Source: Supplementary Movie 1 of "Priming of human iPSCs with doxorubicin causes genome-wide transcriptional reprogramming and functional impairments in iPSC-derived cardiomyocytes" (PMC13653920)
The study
The authors give human induced pluripotent stem cells (iPSCs, line iPS(IMR90)-4) or the cardiomyocytes derived from them (iCMs) a 2 h pulse of the chemotherapy drug doxorubicin, and compare the resulting cells.

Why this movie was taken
It is one of four live-cell videos, one per treatment group, used for motion analysis of the cultures. This one should be the control, iCM_Mt_Mt: mock-treated, with no doxorubicin at the iPSC stage or on day 7 of differentiation. It was filmed on day 9 with a Leica DM IL LED Fluo microscope at 20x, in transmitted light; no fluorescent marker is described, so colours report nothing specific. Single panel. Acquisition was 60 frames per second for about 20 s; many frames in the file are repeats. No clock or scale bar is printed.

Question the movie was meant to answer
Does the culture move without doxorubicin, and if so where, how often and how regularly?

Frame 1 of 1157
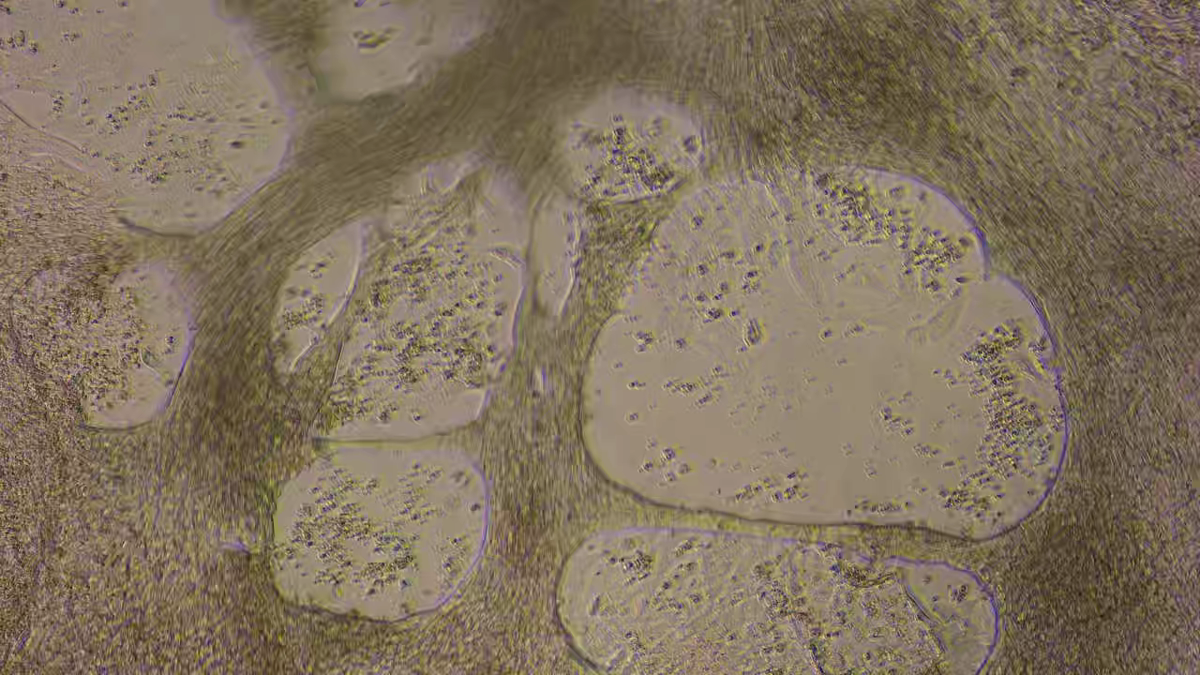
This culture is a sheet of human cardiomyocytes made from iPSCs, at day 9 of differentiation, probably mixed with some non-muscle cells. In other pluripotent-cell heart cultures, beating clusters first appear at about day 8-9 [PMC7140528]. Immature, pacemaker-like cells depolarise on their own, and the action potential spreads through gap junctions. Calcium enters through L-type channels and triggers further release from internal stores, then binds troponin, so myosin pulls on actin and the cells shorten; calcium removal relaxes them. Doxorubicin poisons topoisomerase II, breaking DNA [PMC6584544], and can injure mitochondria [PMC11948046], so it could threaten both cell survival and contraction. This probable mock-treated culture supplies the drug-free baseline: does it beat, where, and how regularly?

The cells have gathered into a continuous, dense network around cell-poor openings, whose smooth, rounded margins suggest that sustained tension drew the sheet together. The upper band is smeared into streaks while the lower-left sheet still shows a granular texture, so the streaks may report movement during the exposure rather than aligned fibres, and part of the tissue may already be in motion. Clumps of small, granular bodies in the openings are probably dead or loosely attached cells; without doxorubicin, ordinary loss during differentiation could account for them. The continuous tissue offers a possible path for coordinated beating, but one still frame cannot show whether the muscle is contracting or at rest, or which regions are cardiomyocytes.

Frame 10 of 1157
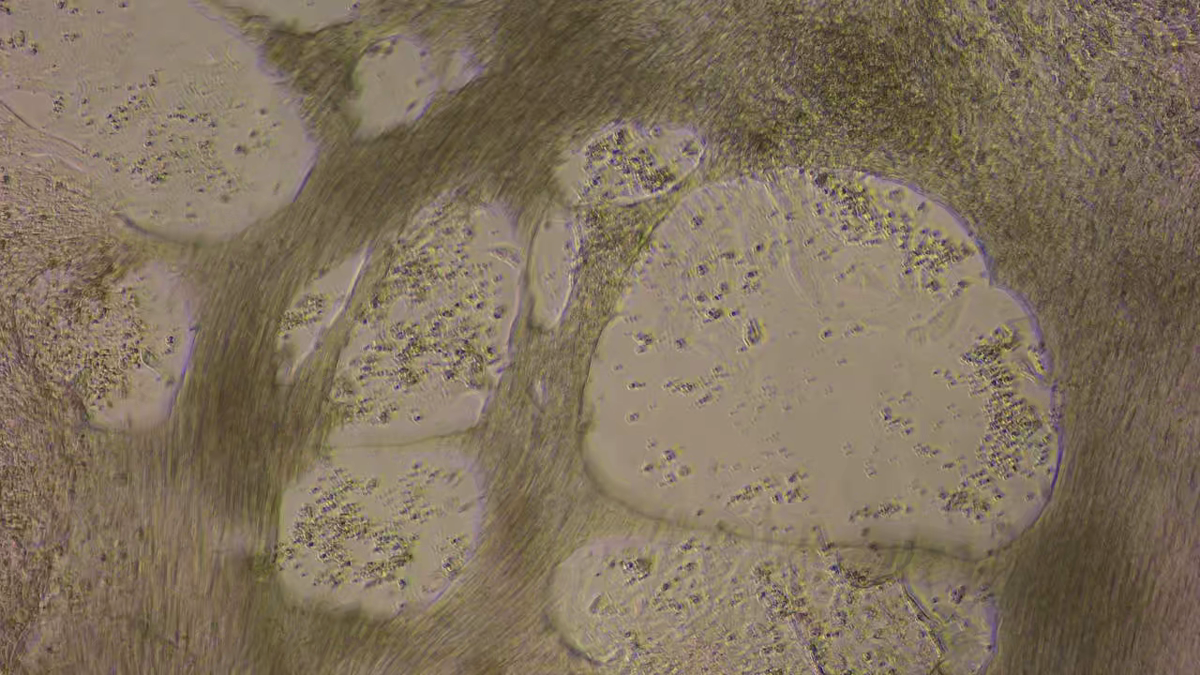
The cardiomyocyte network makes a two-part movement that looks like one beat. It lifts first: the upper band jumps toward the top right, and the sheets, bridges and even the strand below the largest opening shift upward together. In the next image the band swings a long way down over the smaller openings, carrying its own opening with it and ending lower and slightly right of where it began. The lower margin of the largest opening now moves outward while its far side draws slightly in. The lower-left sheet has hardly begun to come down, so the regions reverse in turn rather than all at once. The granular bodies on the dish stay put, so stage drift cannot explain this. The band even slides over some of them, so it is probably only loosely anchored there.

Such fast, concerted movement fits calcium-triggered actomyosin shortening in coupled cells. A lift followed by a downswing could be upper and lower regions pulling in succession, though thinner strands and non-muscle cells may be moved passively. Contraction and recoil are not yet distinguishable, because the resting position is unknown, and repeated frames hide the true speed. One movement establishes neither rate nor regularity.

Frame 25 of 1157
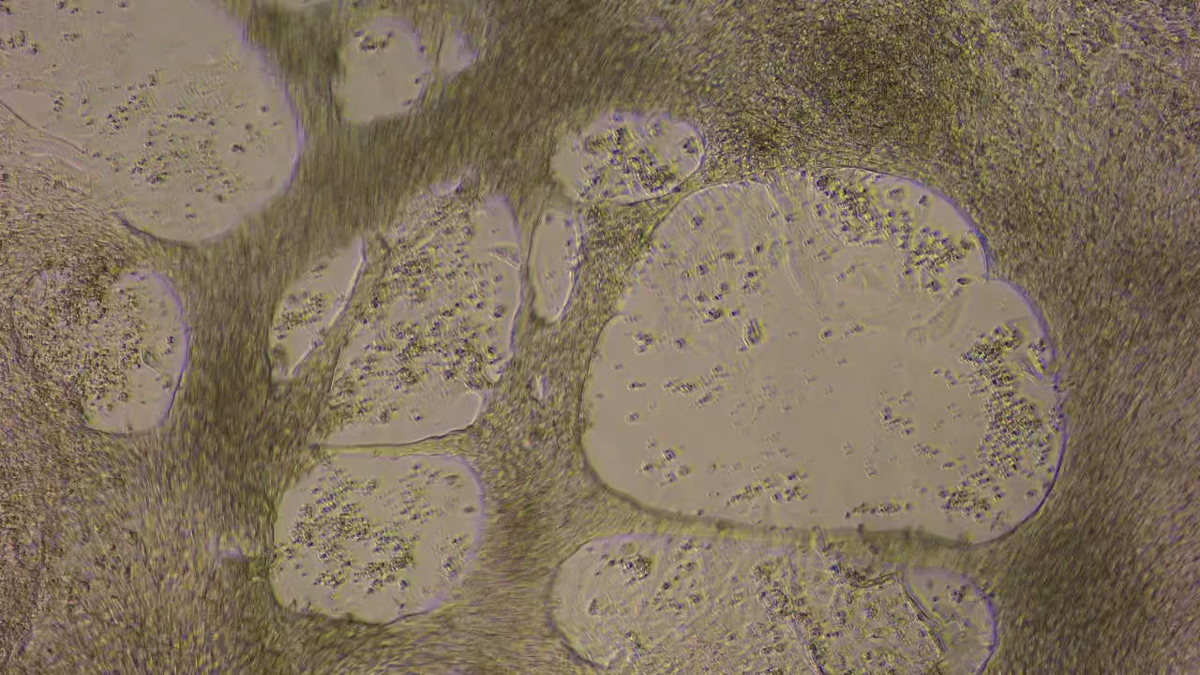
The cardiomyocyte network first finishes its downswing and then reverses, so the earlier movement was one half of an out-and-back stroke, as expected of a beat. The left bridges, the strand below the largest opening and the lower-left sheet reach their lowest position after the upper band has nearly stopped. The left bridges slow almost to a stop before the upper band sweeps back up and off the openings it had covered. By now the lower margin of the largest opening is drawing back in, while the loose bodies stay put. The right-hand sheet recovers fastest.

The simplest reading is relaxation: calcium returns to stores or leaves the cells, cross-bridges detach, and stretched tissue recoils. Pull from a neighbouring region could also drive this return, since the resting position is still unknown.

The left bridges turn granular when they pause and streak again when they move, so their streaks report motion and are not good evidence of fibre alignment. The regions also turn around at slightly different times. Rate and regularity remain open.

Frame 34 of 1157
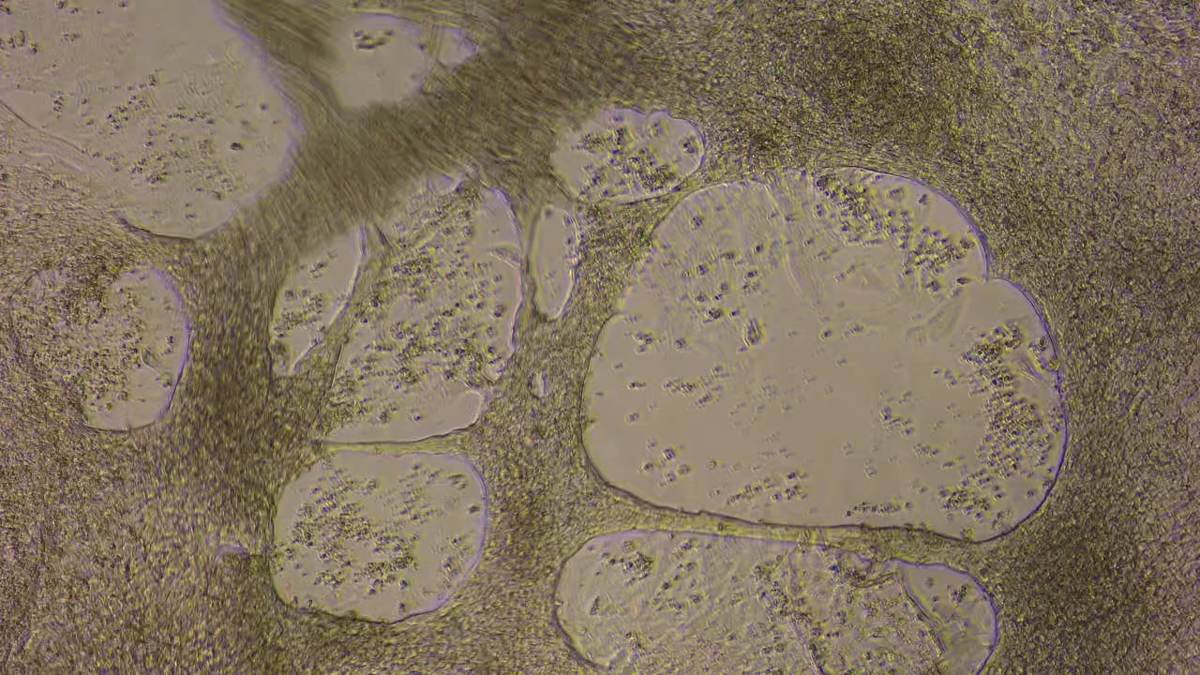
Most of the cardiomyocyte network is settling at the end of its return stroke, while the upper band is still moving. The sheet to the right, the left bridges and the strand below the largest opening lose their streaks and show crisp grain and sharp margins. The upper band stays blurred as it carries its small opening further up and slightly left.

This fits late relaxation: as calcium falls, fewer cross-bridges pull and elastic recoil fades, although a pause before another pull could look the same. The band may finish last because it travels furthest and is loosely anchored, or because its cells were activated later; motion alone cannot separate mechanical from electrical delay.

The band's streaks turn from nearly vertical to oblique, supporting motion blur and suggesting that its return path curves as neighbouring regions release at different times. Repeated frames hide exactly when the slowing occurred, and one cycle cannot give rate or regularity.

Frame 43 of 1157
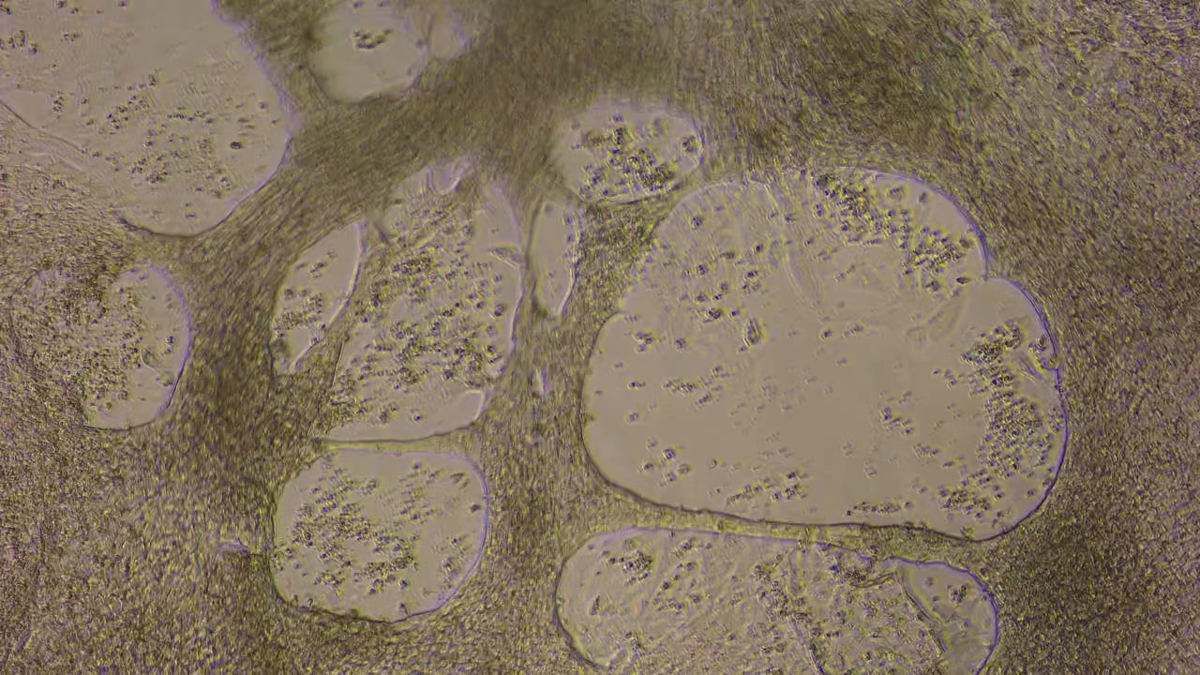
The cardiomyocyte network is starting its next beat. The tissue along the top of the field, crisp a moment ago, blurs first, while the lower sheets and the strand below the largest opening stay crisp and shift upward only slightly. The upper band carries its small opening further up and slightly left, and the upper margin of the neighbouring opening rises with it. The band never came fully to rest, so its late recoil and the new pull overlap. The loose bodies stay fixed.

The tissue is now close to its state in the opening frame, just before the lift that preceded the first downswing. The two moments are about 0.7 s apart, a first estimate near 85 beats per minute, uncertain by one distinct image, or about 0.13 s. Pure recoil should fade rather than spread to new tissue, so cells at the top of the view or beyond it are probably shortening and pulling their neighbours. A staggered release, with one region letting go after another, remains possible. Regularity needs several full cycles.

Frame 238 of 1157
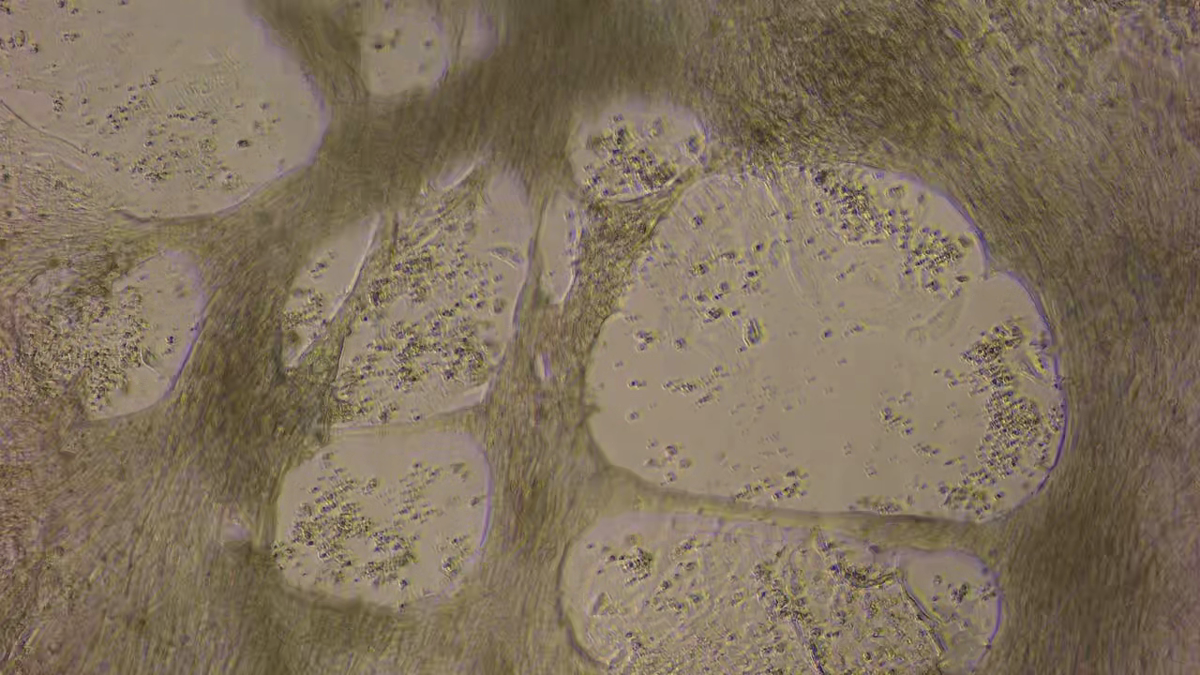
The cardiomyocyte network is still beating and retraces a similar loop. Four more beats have run their course and a fifth is under way. In each, tissue lifts toward the top right, the upper band swings rapidly down over the neighbouring openings, and then recoils more slowly up and left. The four cycles average about 0.77 s, or 78 beats per minute if the file timing is true. Repeated frames make single intervals unreliable, so regularity is not yet measured.

Now the tissue is in the lift: the strand below the largest opening rises, and the sheets on both sides streak with motion. The field is mechanically linked, although some areas may be passive. A curved path suggests regions pulling in succession.

The lift recurs just before every fast downswing, so together they are more likely staggered contraction, and the slower return relaxation.

The openings, bridges and loose bodies keep their arrangement, so repeated beating has not visibly torn the network.

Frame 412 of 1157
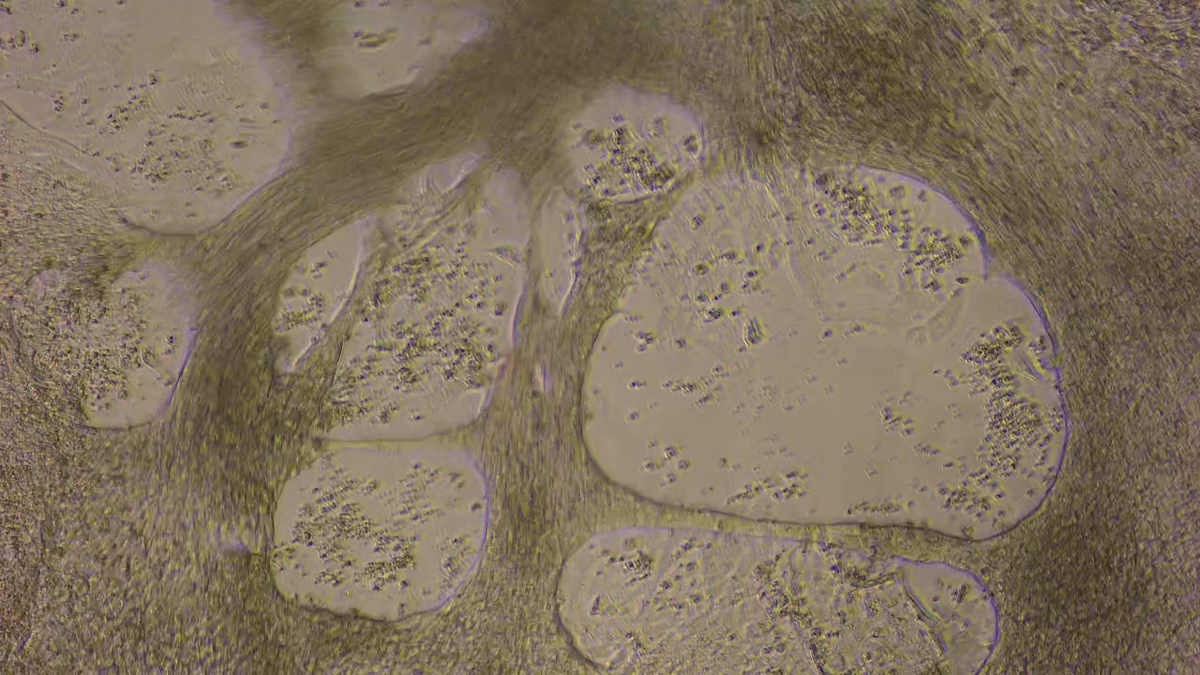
The cardiomyocyte network keeps beating through the same loop without visible fatigue. Four cycles separate the lift at frame 238 from this one, averaging about 0.73 s, close to the earlier 0.77 s. This suggests a steady pacemaker near 80 beats per minute, although uneven repeats in the file still blur each single interval.

This frame catches the next beat starting. The upper band and the bridge beside the narrow opening streak abruptly and the band is well into its lift, while the right-hand sheet and the strand below the largest opening have only begun to soften and have moved far less. At frame 238, slightly later in the lift, both were moving. So motion begins in or near the upper band and then reaches them, probably by electrical spread through gap junctions, passive pulling, or both.

The fast lift and downswing, followed by a return of nearly half a second, support contraction followed by calcium-clearing relaxation. Openings and bridges keep their arrangement, so the tissue withstands this load.

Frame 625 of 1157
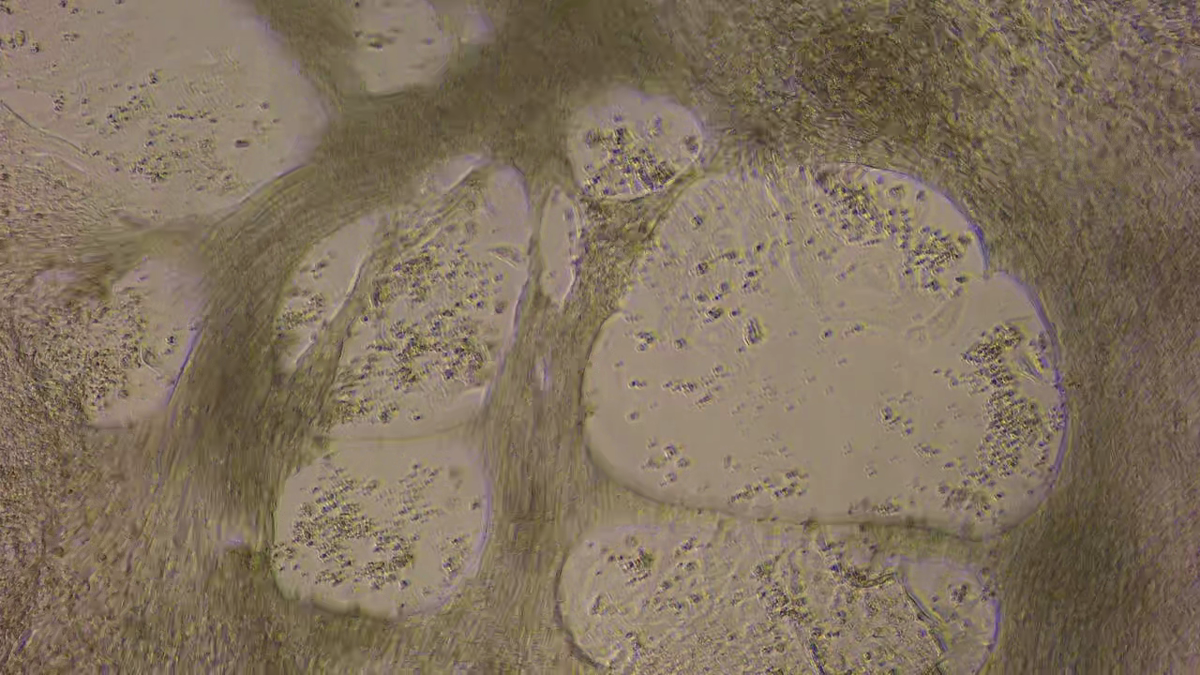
The cardiomyocyte network is still beating through the same loop: five cycles separate the lift at frame 412 from this one, averaging about 0.72 s, or 83 beats per minute by file time. The latest lift follows the one before by only about 0.63 s, but the upper band jumps from mid-recoil straight into the lift, with the usual late-recoil step absent. A lost image explains that better than an early pacemaker discharge, so the pace has probably not changed.

The upper band is lifting, and the strand below the largest opening and the sheet at its lower right, both barely displaced at frame 412, are now moving too. This is a later moment of the same spread of motion. In the beat just finished, the tissue swung down fast, held briefly at its extreme while its grain sharpened, then returned more slowly, as expected of peak shortening followed by calcium clearance.

Bridges and openings remain intact, without visible weakening.

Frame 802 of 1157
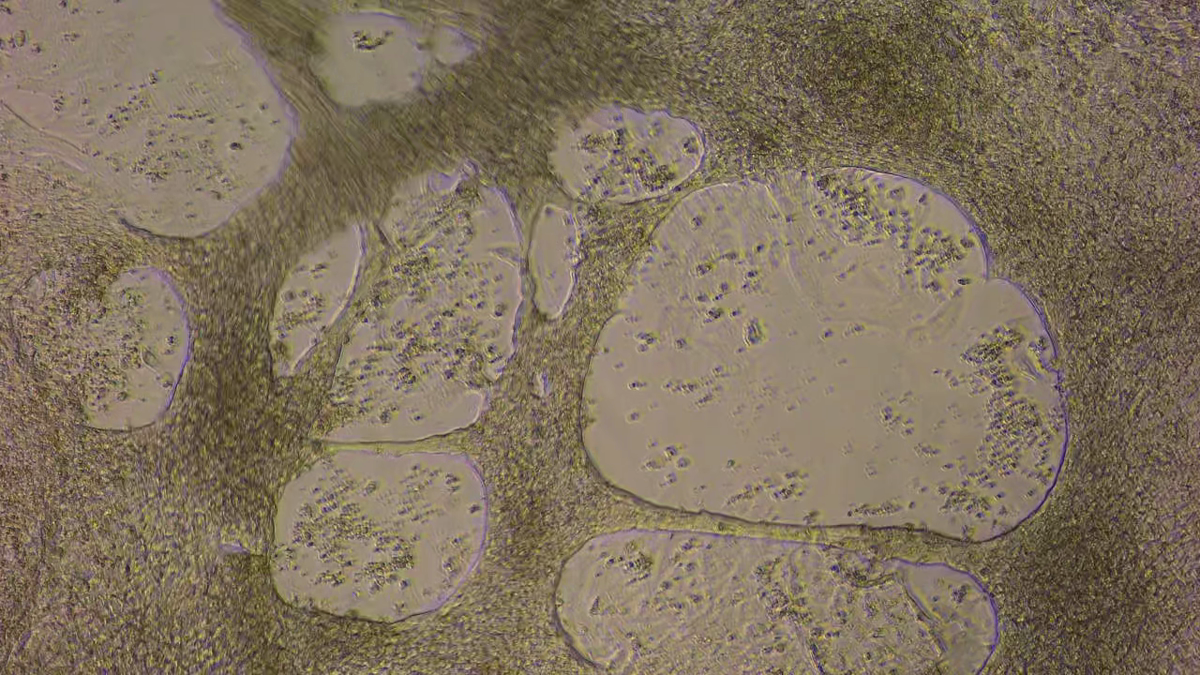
The cardiomyocyte network is still beating through the same loop, and the pace holds. Since the lift at frame 625 that beat has finished and three more have followed, their lifts about 0.79 s apart, or 76 beats per minute by file time. The latest beat looks short, because a step of the loop is missing between its lift and its low extreme; the average over three cycles is the safer measure. These averages are consistent with a steady pacemaker, although single irregular beats cannot be judged from file time.

The tissue is now late in relaxation. The bridges, right-hand sheet and strand below the largest opening are crisp, while the upper band still creeps upward, as at frame 34. Earlier in this beat the right-hand sheet was already streaking on its way back while the left bridges, granular and nearly still, were at their lowest. The regions therefore turn and finish in sequence, through delayed electrical activation, mechanical pull or both.

Bridges, openings and loose bodies keep their arrangement, and the swing is as large as before, so neither tearing nor fatigue is evident.

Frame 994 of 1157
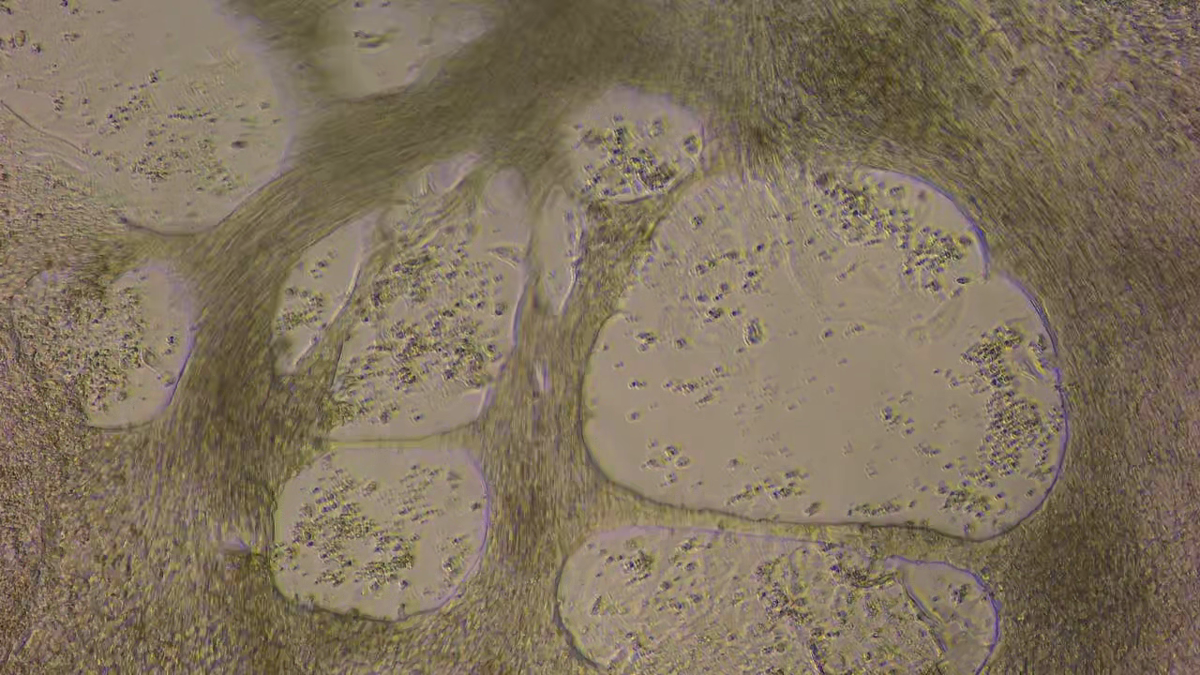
The cardiomyocyte network is still beating through the same loop. Four more beats have passed in about 3 s, averaging about 0.74 s or 81 beats per minute by file time, and another contraction now begins. The upper band is well into its lift and fully streaked, while the right-hand sheet, the bridges beneath the band and the strand below the largest opening have moved only a small fraction as far; the lower-left sheet is the sharpest. As at frame 412, motion begins at the top and spreads downward, so the order of recruitment looks reproducible. A stable excitation path could explain this, as could slack taken up across passive tissue.

The beat just finished keeps its shape: a fast, field-wide downswing, brief sharpening at the extreme, then slower recoil, consistent with calcium clearance.

The averages over each run of beats have stayed between about 76 and 83 per minute, and the differences are within what unevenly held images can create, so they do not show a real change of pace. Bridges and openings remain intact, with no evident fatigue.

